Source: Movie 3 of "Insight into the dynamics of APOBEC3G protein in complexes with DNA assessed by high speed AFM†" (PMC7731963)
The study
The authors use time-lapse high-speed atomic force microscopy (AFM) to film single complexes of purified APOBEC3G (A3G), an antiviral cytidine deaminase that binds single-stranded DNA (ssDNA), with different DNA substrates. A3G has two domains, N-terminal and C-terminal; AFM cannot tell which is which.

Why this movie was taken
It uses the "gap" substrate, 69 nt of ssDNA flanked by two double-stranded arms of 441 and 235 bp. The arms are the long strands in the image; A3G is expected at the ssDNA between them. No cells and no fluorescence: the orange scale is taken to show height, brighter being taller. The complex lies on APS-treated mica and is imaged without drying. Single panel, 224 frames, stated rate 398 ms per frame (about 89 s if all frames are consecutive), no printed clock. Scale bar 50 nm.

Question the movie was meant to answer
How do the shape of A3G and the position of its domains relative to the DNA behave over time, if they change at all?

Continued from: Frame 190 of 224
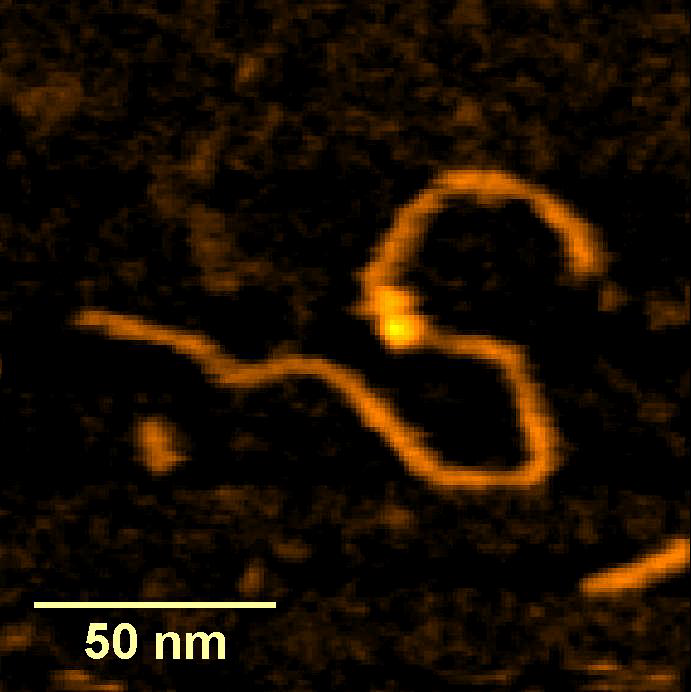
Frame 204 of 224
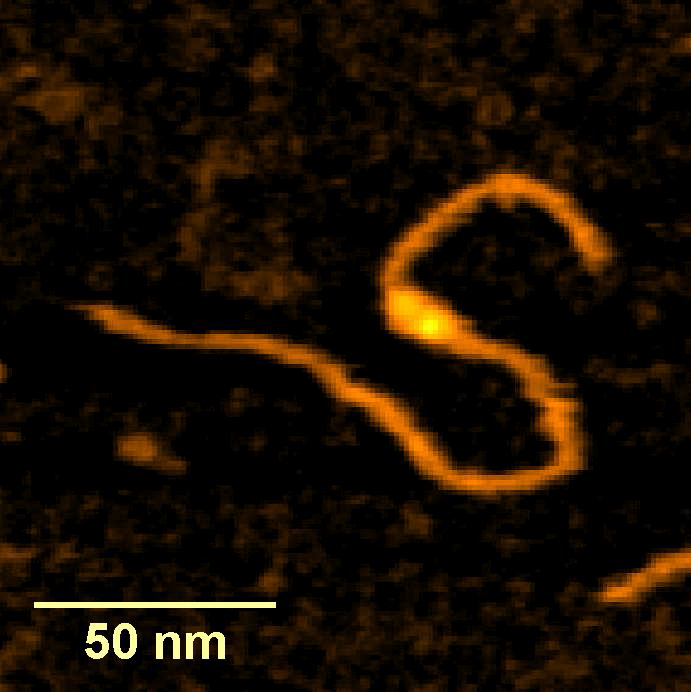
A3G pivots back into line with its DNA and then keeps one layout for most of this 5.6 s interval, still holding the gap. Its upright axis tilts oblique within 0.8 s, with the two lobes clearly parted at about 7 nm. By 1.2 s the dip between them is shallower, and they form an elongated body, the taller part at the long arm and the lower at the short arm, through the end; the dip deepens again for about two frames near 4.4 s. If these are the two domains, they probably lean closer together and apart without changing places, though a slight roll of the protein could also fill the dip. The axis again stays within a few degrees, the same angle it held before the brief upright turn, so this in-line seat is one A3G returns to.

The low neck to the long arm mostly fills in as A3G comes into line, but it thins again for single frames near 3.2 and 5.2 s while the protein holds still. That again argues against progressive release of ssDNA, and against orientation alone setting the neck. The long arm's free end curls and straightens while A3G's layout holds, so bending of the distant duplex does not visibly drive the protein's rearrangements.

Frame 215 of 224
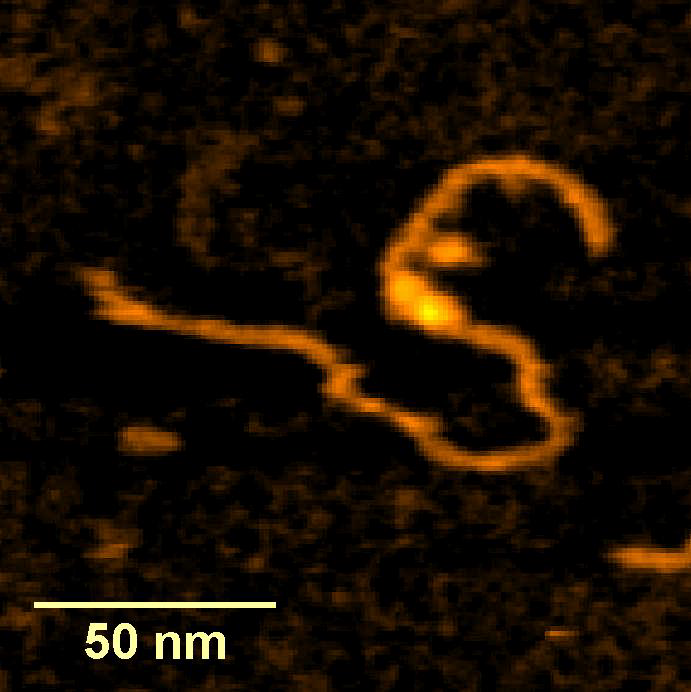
A3G keeps its in-line, two-lobed layout and its grip on the gap while a separate particle settles beside it, inside the short arm's curve. The particle appears about 1.6 s into the interval as a short streak, becomes a rounded body within a frame, and stays for the remaining 2.8 s or so. It lies about 13 nm from A3G's tallest point and is lower than either lobe, though higher than duplex. One frame before it appears, a particle of similar height lies against the hairpin's outer limb some 40 nm away and is then gone, so one mobile particle may have hopped across. A3G shows no matching loss of size, and its lobes stay about 7 nm apart with the taller by the long arm. The particle is therefore probably loosely adsorbed material, perhaps a protein fragment or free protein, rather than a domain or ssDNA loop thrown out of the complex. A low bridge joins it to the short arm in the first frame and again in the latest one, but fades between, so stable binding is not shown.

The long arm's sharp new kinks fall on the same scan lines in both limbs of the hairpin, so they probably reflect jitter during the scan more than duplex bending.

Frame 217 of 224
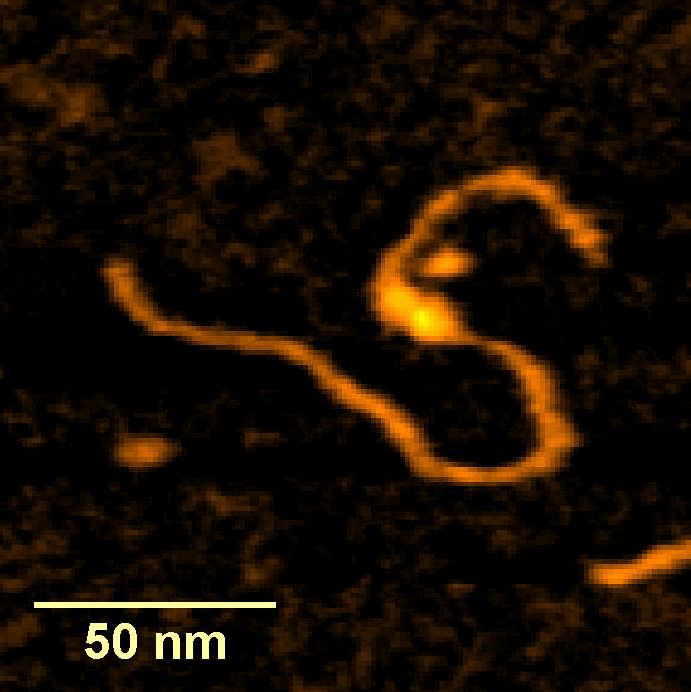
A3G holds its in-line form over these 0.8 s, still gripping the gap with the taller lobe by the long arm and the lobes about 7 nm apart. The newly settled particle stays about 12-13 nm from A3G's tallest point and does not merge with it. Its low bridge is seen next to the short arm's junction with A3G after one frame, then fades to a faint link. A stable attachment is therefore not established, and the particle probably rests on the mica beside the complex.

The long arm's inner end thins to a low neck again in the latest frame, although A3G has barely turned. A small roll of the protein, ssDNA briefly exposed, or duplex lifting between scan lines could each be enough.

The long arm's sharp kinks mostly vanish within one frame, supporting scan jitter. Both arms' free ends keep bending, consistent with thermal motion of loosely held duplex.

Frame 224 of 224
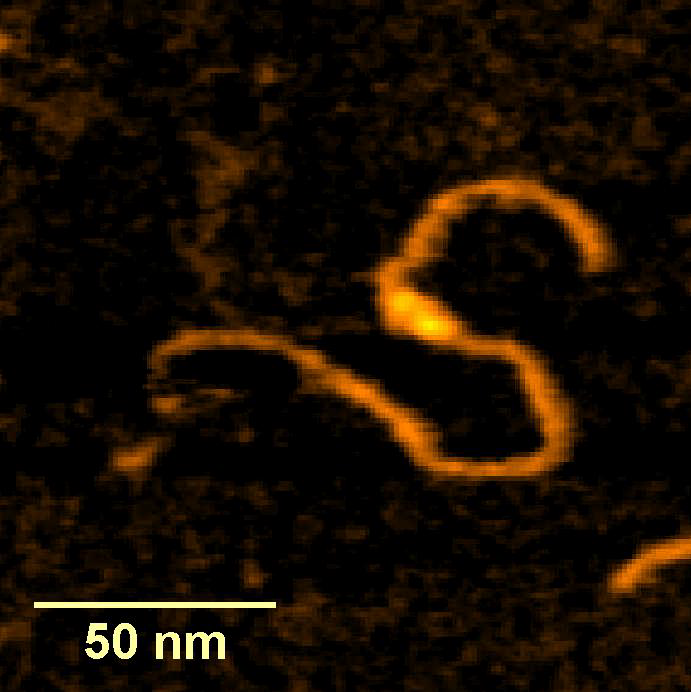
A3G keeps its in-line, two-lobed layout to the end of the movie, with the taller lobe by the long arm and the lobes still about 7 nm apart. The particle inside the short arm's curve is still there after 0.4 s, lower and fainter by 0.8 s, and gone by 1.2 s, while A3G neither grows nor changes shape. As it fades, a faint speck shows beside the hairpin's outer limb, and in the next frame a full-height particle sits there, about as tall as the first. It moves along the limb for two more frames and then leaves. The two are never both full at once, so one loosely held particle probably hopped some 40 nm, back to where a similar one lay before, although two particles cannot be excluded. It shows no sign of having joined the complex.

The low neck to the long arm fills in within one frame and stays largely filled, again without A3G turning much, so it was not progressive release. The long arm's free end swings down and curls while A3G holds still.

Over about 89 s, A3G never visibly left the gap, yet its lobes repeatedly parted, merged and changed position, with abrupt switches between layouts that lasted for seconds. This fits flexibly linked domains on compacted ssDNA, though whole-protein rolling or a second A3G is not excluded.

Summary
One A3G, probably, holds the ssDNA gap between two duplex arms while its shape fluctuates. A3G is known to deaminate cytosines in viral minus-strand DNA, and mobile domains could help it search ssDNA. This movie shows mobility, not catalysis.

A3G is bound at the start, and its lobes part and merge within the first few seconds. It cycles through elongated and compact shapes to about 25 s with the lower lobe projecting away from both arms. Then, within one frame (63 to 64), it switches to a layout with the taller part outward. From about 45 to 58 s it is mostly compact and broad, then opens within one frame into two lobes in line with the arms. It rounds up again from about 64.5 to 69 s, stretching only briefly, and reopens. After that it stays in line to the end (89 s), apart from a brief upright turn near 75 s. It never visibly leaves the gap or moves onto duplex. A thin, low strand settles near the long arm's free end at about 58 s, and a small particle visits the short arm's curve at about 82-87 s; neither visibly changes A3G. Thermal motion is sufficient to explain all of this.

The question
Partly answered. A3G changes shape reversibly, from one compact mass to two lobes about 5-9 nm apart, and its lobes change position relative to the arms. The changes are not only continuous rocking: several layouts last for seconds and switch within about 0.4 s. The early opening (frames 1-9), the switch at frames 63-64, the opening at frames 146-147, and the rounding and reopening (frames 162-175) show this best. The displacement in frame 159 should be set aside, because other features on the same scan lines moved with it.

That the lobes are the two domains is an inference. A crystallised rhesus A3G monomer is about 8.5 nm at its longest, with a five-residue linker [PMC6994475], so peaks 7-9 nm apart would need an extended form. An extended "dumbbell" alternating with a globule has been proposed from earlier AFM [PMC6298963], but in the same work A3G often sat on ssDNA as a dimer. A second A3G, condensed ssDNA or rolling of the whole protein could therefore give similar images. The movie cannot tell the domains apart, and one complex cannot give reliable rates.

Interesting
1. A3G favours one layout late on: from about 69 s its axis stays within about 3 degrees, against 8-27 degrees for most earlier layouts, apart from a brief upright turn, and the taller lobe is by the long arm. This could mean a preferred orientation on ssDNA, or trapping on mica. The steadiness is clear, its cause is not. Film many complexes, swap the arm lengths, reverse the ssDNA polarity, and tag one domain.

2. The duplex ends repeatedly thin to a low neck beside A3G and refill, at the long arm throughout the movie (for example about 0.4, 19, 42, 61, 68 and 86 s) and at the short arm mainly at 5-9 s. The long-arm neck does not follow A3G's orientation late in the movie. A3G might pay out and regather ssDNA, but lifted duplex would look similar. The change is clear; the cause is uncertain. Vary the gap length, and use single-molecule FRET across the gap.

3. The traced path through both arms and A3G is only about 235-245 nm, close to the 230 nm expected for the duplex alone, although 69 nt of extended ssDNA could add about 40 nm. A3G may compact the ssDNA, but bare ssDNA coils too. The shortness is fairly certain, A3G's role is not. Compare protein-free gap DNA and ssDNA-binding mutants.

